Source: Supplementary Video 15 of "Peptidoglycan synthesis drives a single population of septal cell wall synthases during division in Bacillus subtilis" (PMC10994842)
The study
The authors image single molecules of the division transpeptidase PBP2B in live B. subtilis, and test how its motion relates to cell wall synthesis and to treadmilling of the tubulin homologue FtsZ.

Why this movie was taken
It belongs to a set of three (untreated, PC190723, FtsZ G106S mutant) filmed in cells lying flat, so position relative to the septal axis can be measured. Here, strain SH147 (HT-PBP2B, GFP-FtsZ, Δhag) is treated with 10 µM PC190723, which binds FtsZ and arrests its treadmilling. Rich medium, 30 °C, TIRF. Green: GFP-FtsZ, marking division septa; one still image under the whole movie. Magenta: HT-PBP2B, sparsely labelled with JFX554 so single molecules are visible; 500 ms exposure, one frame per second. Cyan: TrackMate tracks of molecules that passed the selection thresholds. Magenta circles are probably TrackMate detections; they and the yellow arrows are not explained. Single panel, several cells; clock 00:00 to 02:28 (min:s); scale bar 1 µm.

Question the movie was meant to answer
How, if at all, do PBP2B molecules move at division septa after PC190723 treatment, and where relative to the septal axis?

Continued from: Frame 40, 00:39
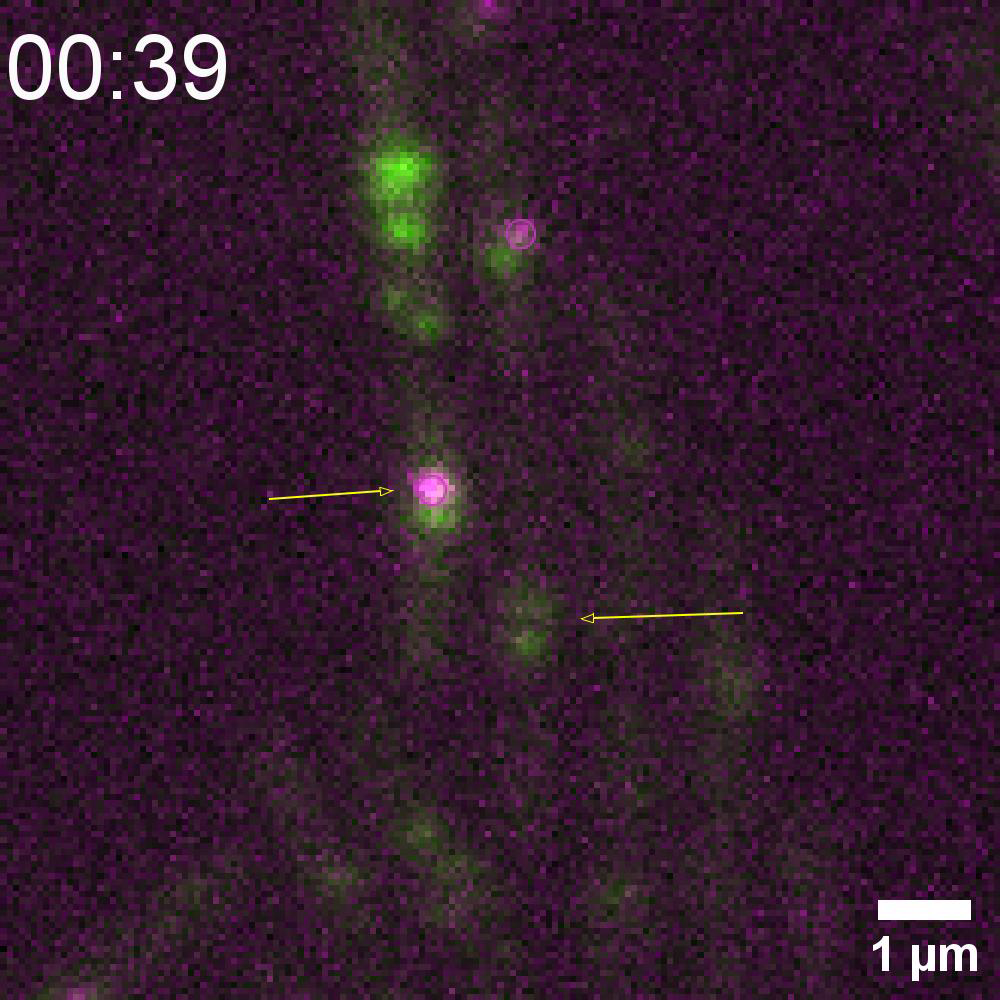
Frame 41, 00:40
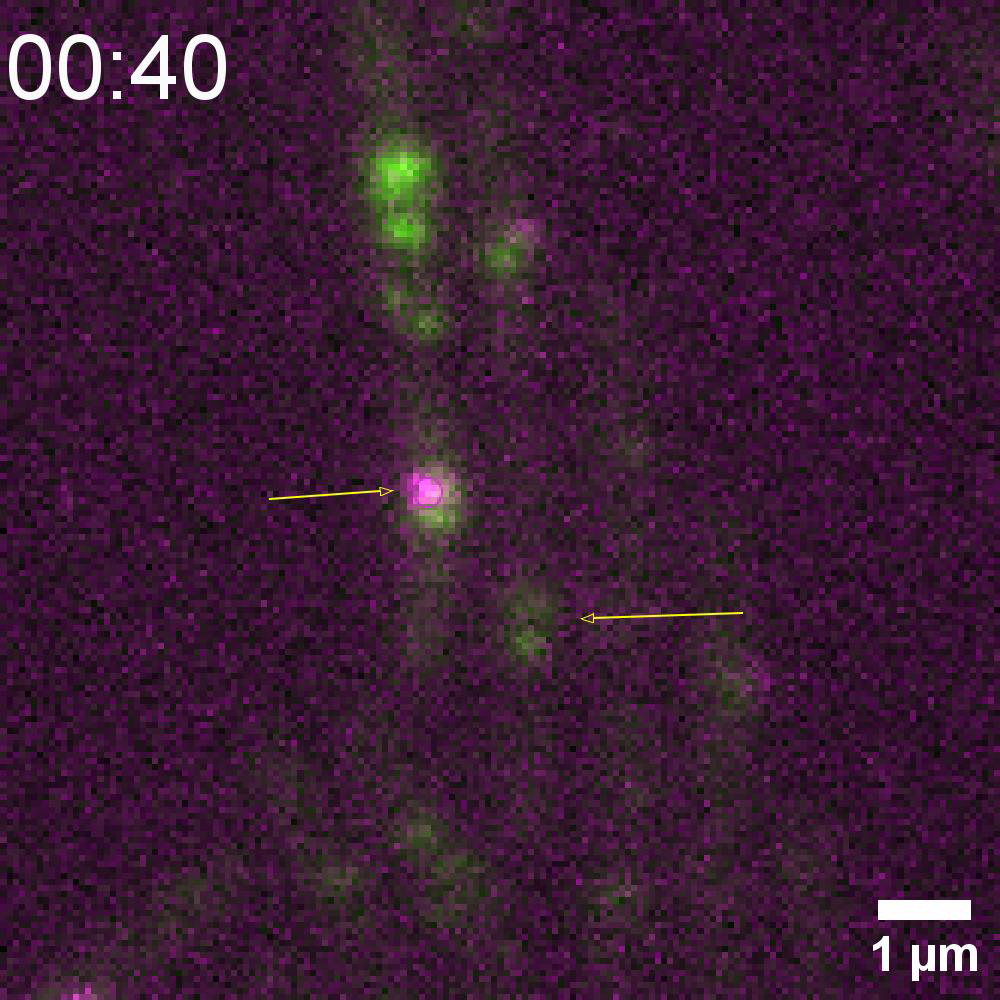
PBP2B stays bound or tightly confined at the left arrowed septum, now for about 10 s, and remains bright beside the FtsZ centre. Its signal shifts by about 0.06 µm, mostly across the cell toward one side. That is the direction expected for motion around the division ring, but 60 nm in one second is faster than the 9–22 nm/s reported for engaged division enzymes in other bacteria (PMC9525312, PMC6386697). It is also larger than the localisation jitter of a spot this bright. The signal is broad, so a second labelled molecule toward the flank may be pulling the apparent position that way. Only further steps the same way, with FtsZ treadmilling expected to be arrested, would favour synthesis.

At the upper right patch, PBP2B is no longer detected but a weak signal persists in the same place at the FtsZ edge. The molecule has therefore probably not left, and its dropouts reflect dimness more than unbinding. No track is drawn yet.

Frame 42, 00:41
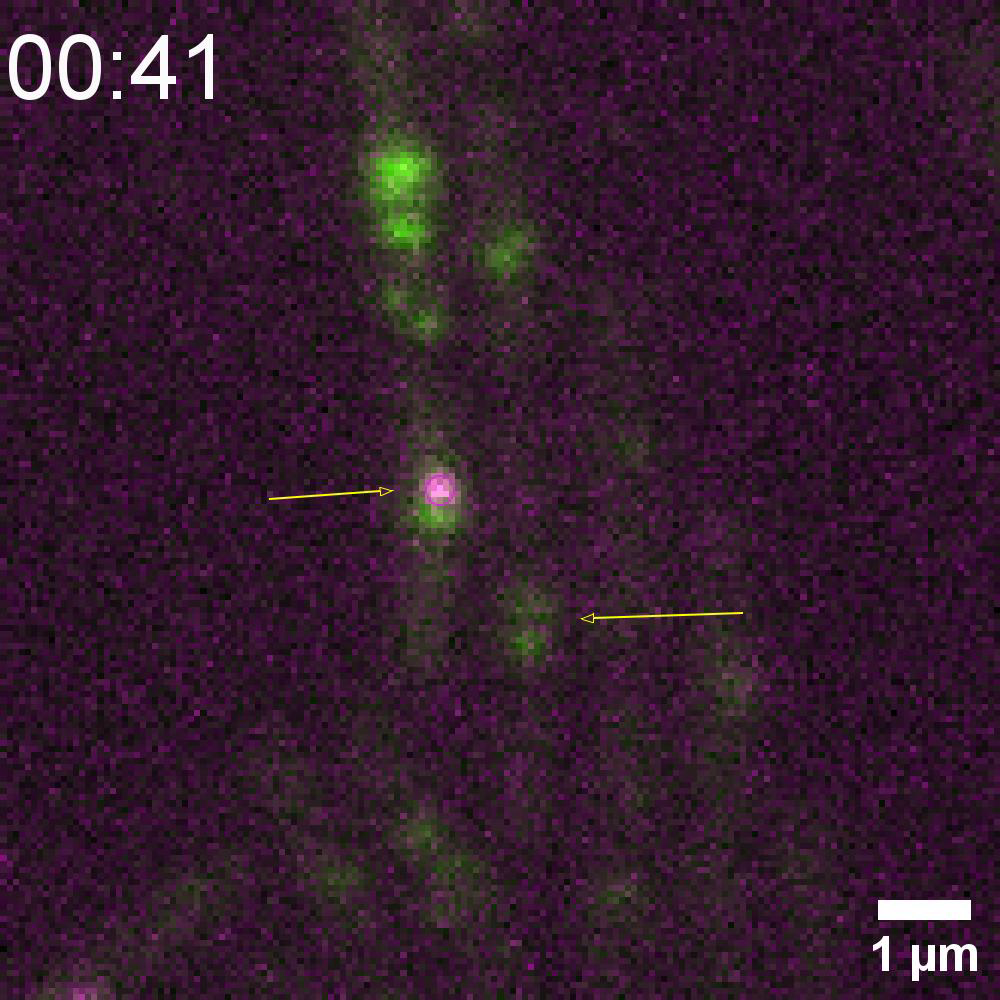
PBP2B at the left arrowed septum stays with the division machinery, now for about 11 s, but the latest step argues against a steady run around the ring. The detection shifts about 0.1 µm across the cell, from one flank of the FtsZ band toward mid-width, with almost no lengthwise change. This apparently undoes the sideways step at 00:40, which now looks more like jitter or confined motion than the start of synthesis-driven movement.

The signal also becomes dimmer and more compact, and its flank-side part disappears. If two labelled PBP2B molecules overlapped here after the brightening at 00:38, loss of one by bleaching or release could shift the apparent position without either moving. A single molecule relocating within the band fits as well.

At the upper right patch, the weak edge signal is no longer discernible, so PBP2B there has bleached, blinked or left. No track is drawn yet.

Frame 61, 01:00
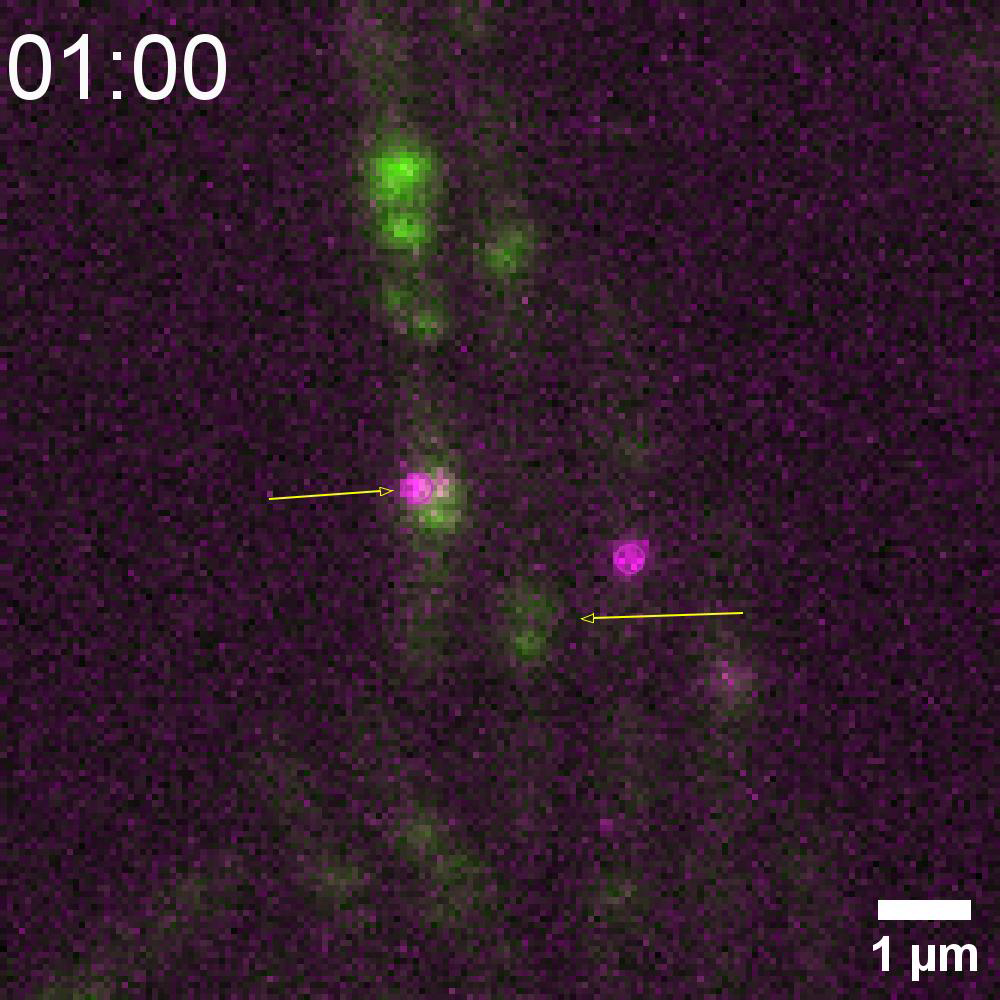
PBP2B at the left arrowed septum is released and then replaced. The molecule held near mid-width is still there at 00:45, about 15 s after its arrival. At 00:46 the signal lies about 0.3 µm away lengthwise, and by 00:47 another 0.35 µm off, beyond the band's margin. If this is one molecule, its stay ended by unbinding into diffusion rather than by bleaching. PBP2B is back in the band by 00:49–00:50, when two molecules are detected. The one in the band shifts about 0.15 µm toward the flank by 00:54, with little lengthwise change. Its average of 35–40 nm/s is somewhat faster than reported for septal synthases in other bacteria. The signal then lies about 0.3 µm inward at 00:57, dimmer, is largely flankward again a second later, and has both flank and mid-width parts by 01:00. Two molecules alternating in detection explain this better than one running both ways.

In the cell farther right, PBP2B moves about 0.5 µm lengthwise toward a faint FtsZ band by 00:54, then slows and dims there, suggesting diffusion followed by capture. At the brightest FtsZ patch, at the upper left, a detection switches flanks within 3 s, too fast for a typical processive synthase if it is one molecule.

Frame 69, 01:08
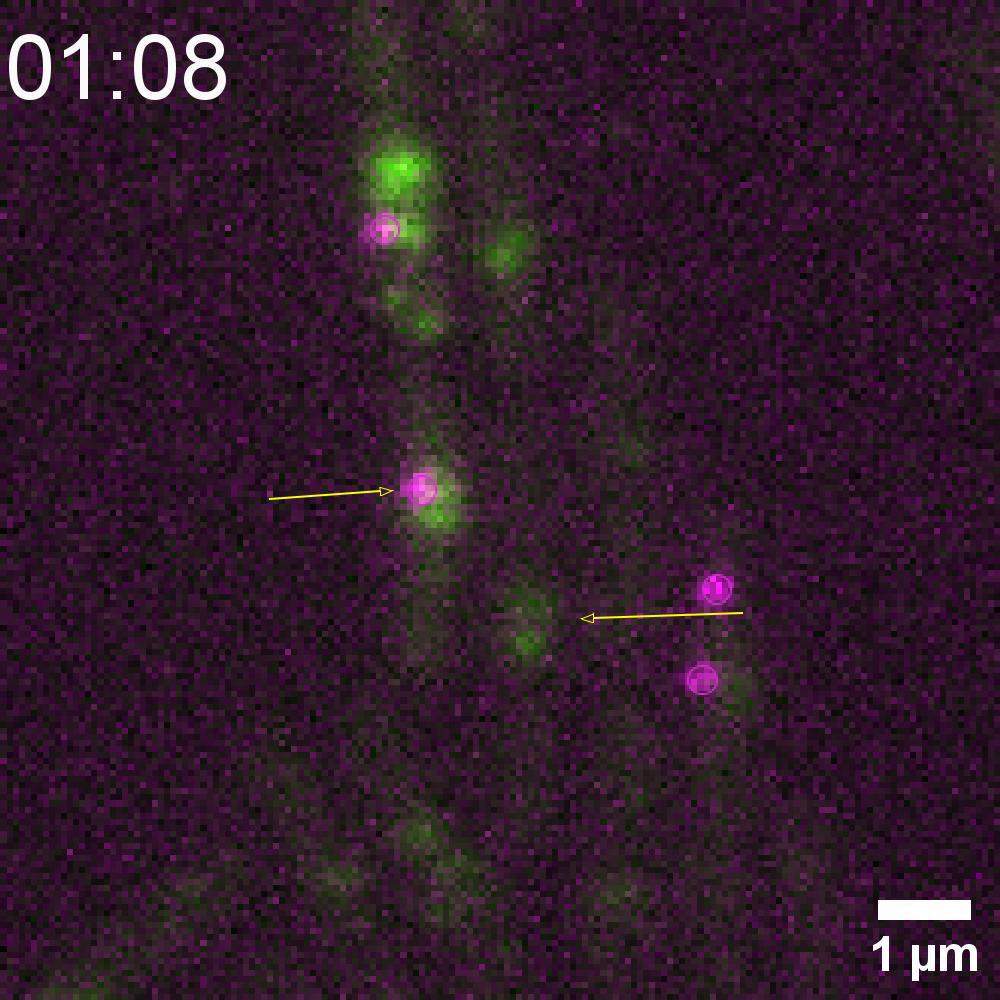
PBP2B at the left arrowed septum is now nearly immobile. One molecule is detected at mid-width at 01:01; from 01:02 to 01:08 the detection sits about 0.15–0.2 µm flankward and moves less than 0.05 µm. A synthase running at 10–20 nm/s would usually have gone about 0.1 µm across the cell. PBP2B therefore looks bound without advancing, although motion up the ring's curved side would be foreshortened. Flank and mid-width signals were both present at 01:00, which again suggests two molecules here.

In the far-right cell, PBP2B jitters at the faint FtsZ band until 01:06, then shifts about 0.25 µm across the cell by 01:08. The direction is that of motion around the ring, but more than 100 nm/s is too fast for synthesis, so this was probably a diffusive hop or another molecule. Another molecule appears about 1 µm away lengthwise. In the neighbouring cell, bright PBP2B fades in place by 01:03, suggesting bleaching or blinking. At the brightest FtsZ patch, PBP2B shifts about 0.2 µm lengthwise, not around the ring.

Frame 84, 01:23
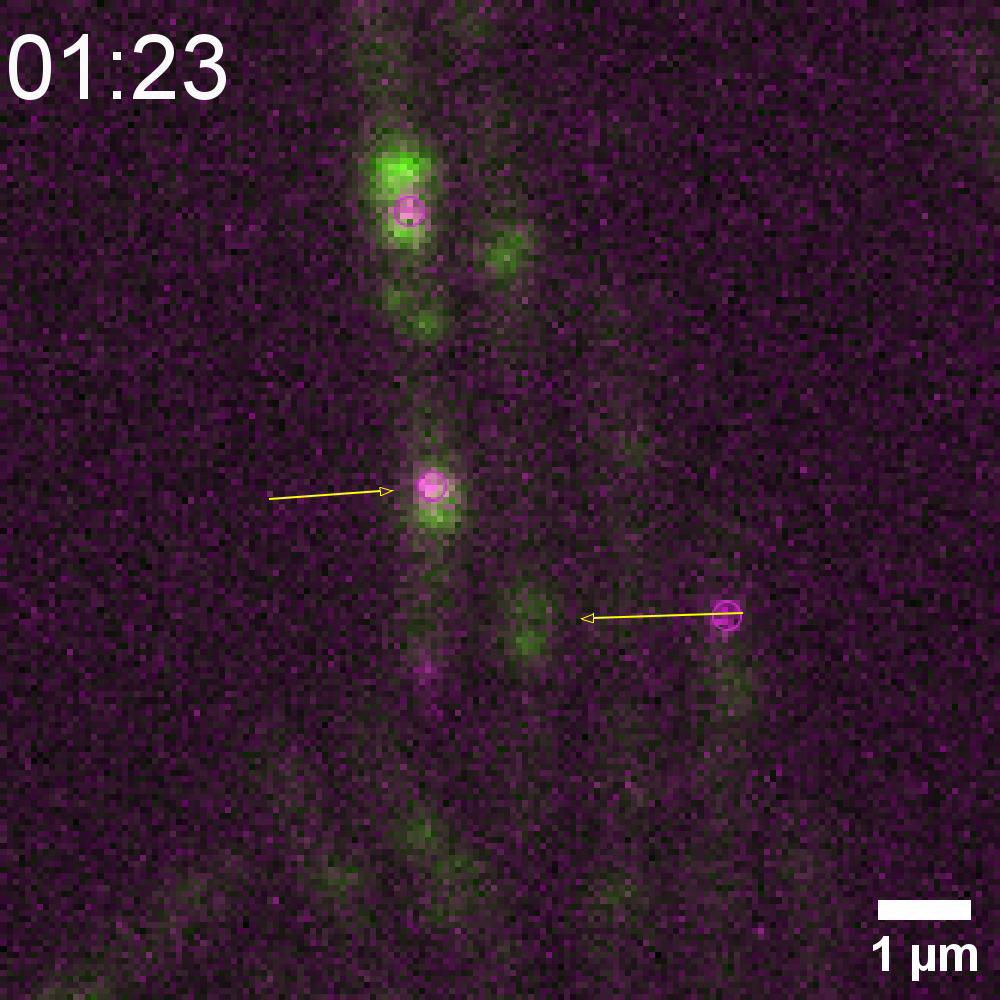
PBP2B at the left arrowed septum may be starting to move along the division plane. It stays at one flank of the FtsZ band until 01:14, more than 10 s in all, then shifts about 0.13 µm across the cell toward mid-width by 01:18 and holds there to 01:23. Lengthwise change is negligible and no reversal shows. The shift, at about 30 nm/s, is brief and at the fast end of what is reported for septal synthases, for example 22 ± 13 nm/s in *Streptococcus pneumoniae* (PMC6386697), so PBP2B driven by its own synthesis without treadmilling is plausible. However, mid-width PBP2B was seen here before, so a fading flank molecule beside another would also move the signal inward.

PBP2B in the far-right cell behaves differently. The molecule at the faint FtsZ band is unmoved from 01:09 to 01:12 and lost by 01:13. A bright molecule detected at 01:20 shifts about 0.3 µm, mostly lengthwise, by 01:23, as in diffusion. At the brightest FtsZ patch, PBP2B jumps about 0.4 µm by 01:09–01:10, later recurring between two FtsZ bands. No track is drawn yet.

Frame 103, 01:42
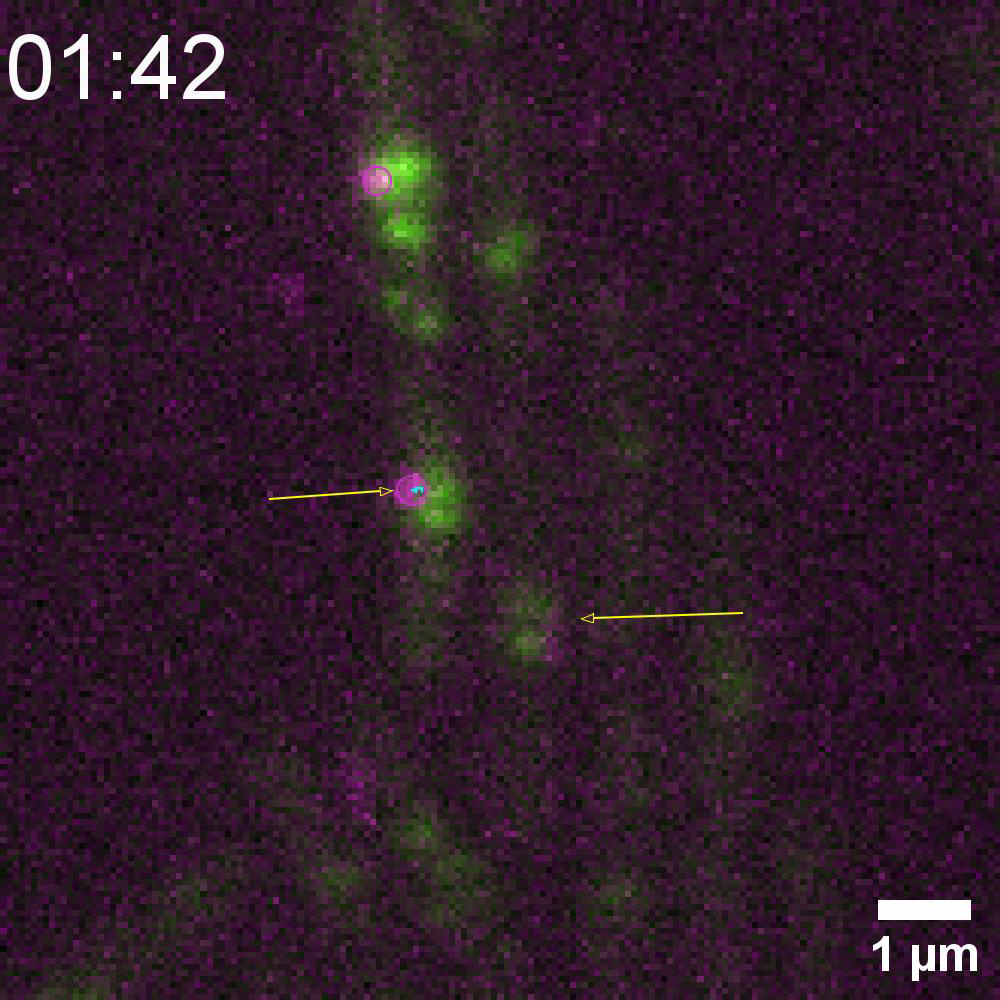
PBP2B at the left arrowed septum now makes the most convincing directed run so far. From 01:23 to 01:42 it moves about 0.23–0.25 µm across the cell, from near mid-width to the edge of the FtsZ band, with under 0.05 µm lengthwise change and no reversal beyond localisation jitter. The average is about 12 nm/s. The signal almost disappears at 01:28 and returns a second later slightly farther along, so a blink is likely but continuity is not proven; the first accepted track appears just after this, from about 01:30. Slow motion along the division plane, with treadmilling presumably arrested, fits PBP2B driven by its own peptidoglycan synthesis and argues against FtsZ carrying it. Foreshortening near the flank would make the true speed somewhat higher.

At the brightest FtsZ patch, PBP2B drifts flankward while fading, by about 0.3 µm between 01:32 and 01:41, then lies about 0.17 µm back inward and brighter at 01:42. It is undetected at 01:39, so two molecules are possible. In the far-right cell, PBP2B is lost by 01:26 and detected only briefly, from 01:33 to 01:37, as expected for unengaged, diffusing molecules. The right arrowed septum shows only weak signal at its edge.

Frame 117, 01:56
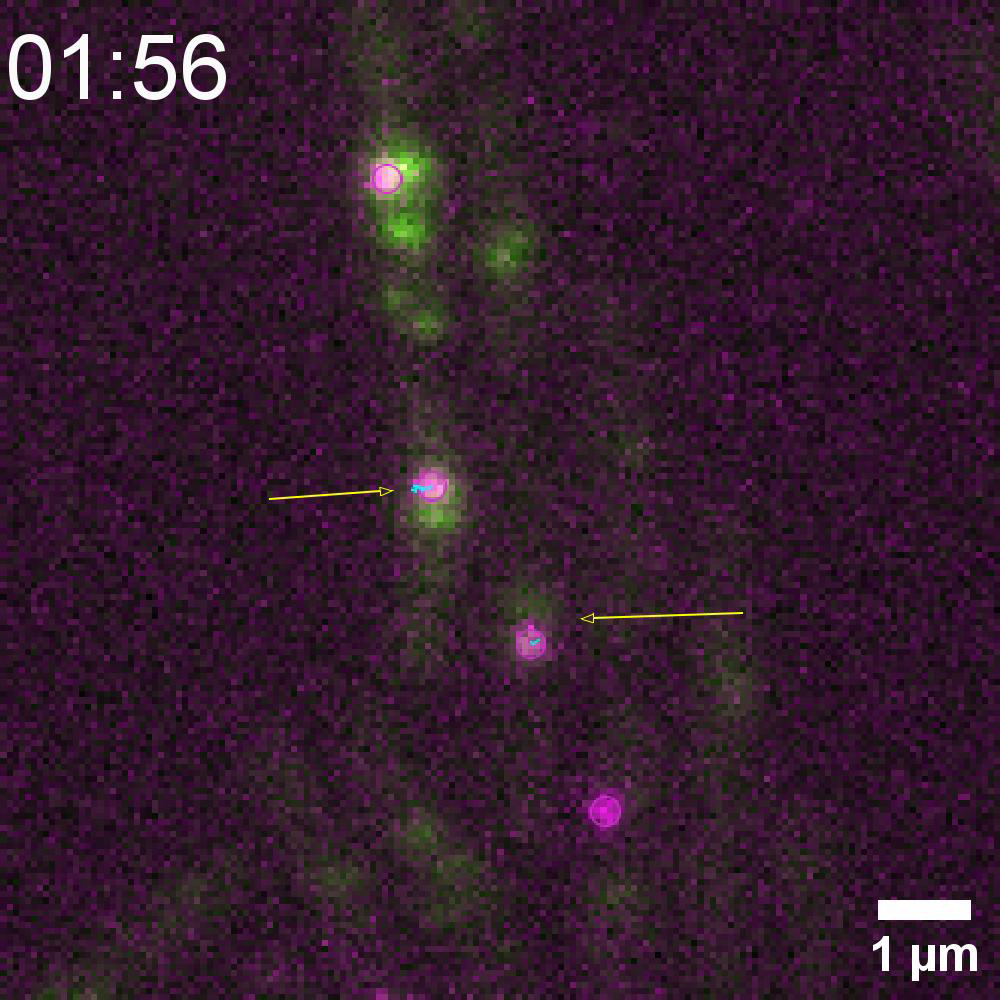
PBP2B at the left arrowed septum is moving along the division plane again, but in the opposite direction. After 01:42 it turns near the flank, advances about 0.22 µm toward mid-width by 01:54 and then holds, with no clear setback and under 0.05 µm net lengthwise change. At about 19 nm/s, with steps as regular as localisation jitter allows, this run fits synthesis-driven motion without treadmilling. PBP2B stays detectable every second through the turn and hardly changes in brightness there, so one molecule or complex reversing is likelier than a second taking over, though not proven. The modest brightening later in the run fits approach to the coverslip-facing membrane in TIRF, or a second labelled molecule.

PBP2B at the right arrowed septum, dim but present from about 01:43, also shifts inward by about 0.1 µm between 01:49 and 01:56. Its new track is short, but the pace of about 15 nm/s supports slow motion at a second septum.

At the brightest FtsZ patch, PBP2B moves lengthwise and back, then across and partly back, suggesting confined diffusion or alternating molecules. Elsewhere, PBP2B appears briefly away from septa, probably unengaged.

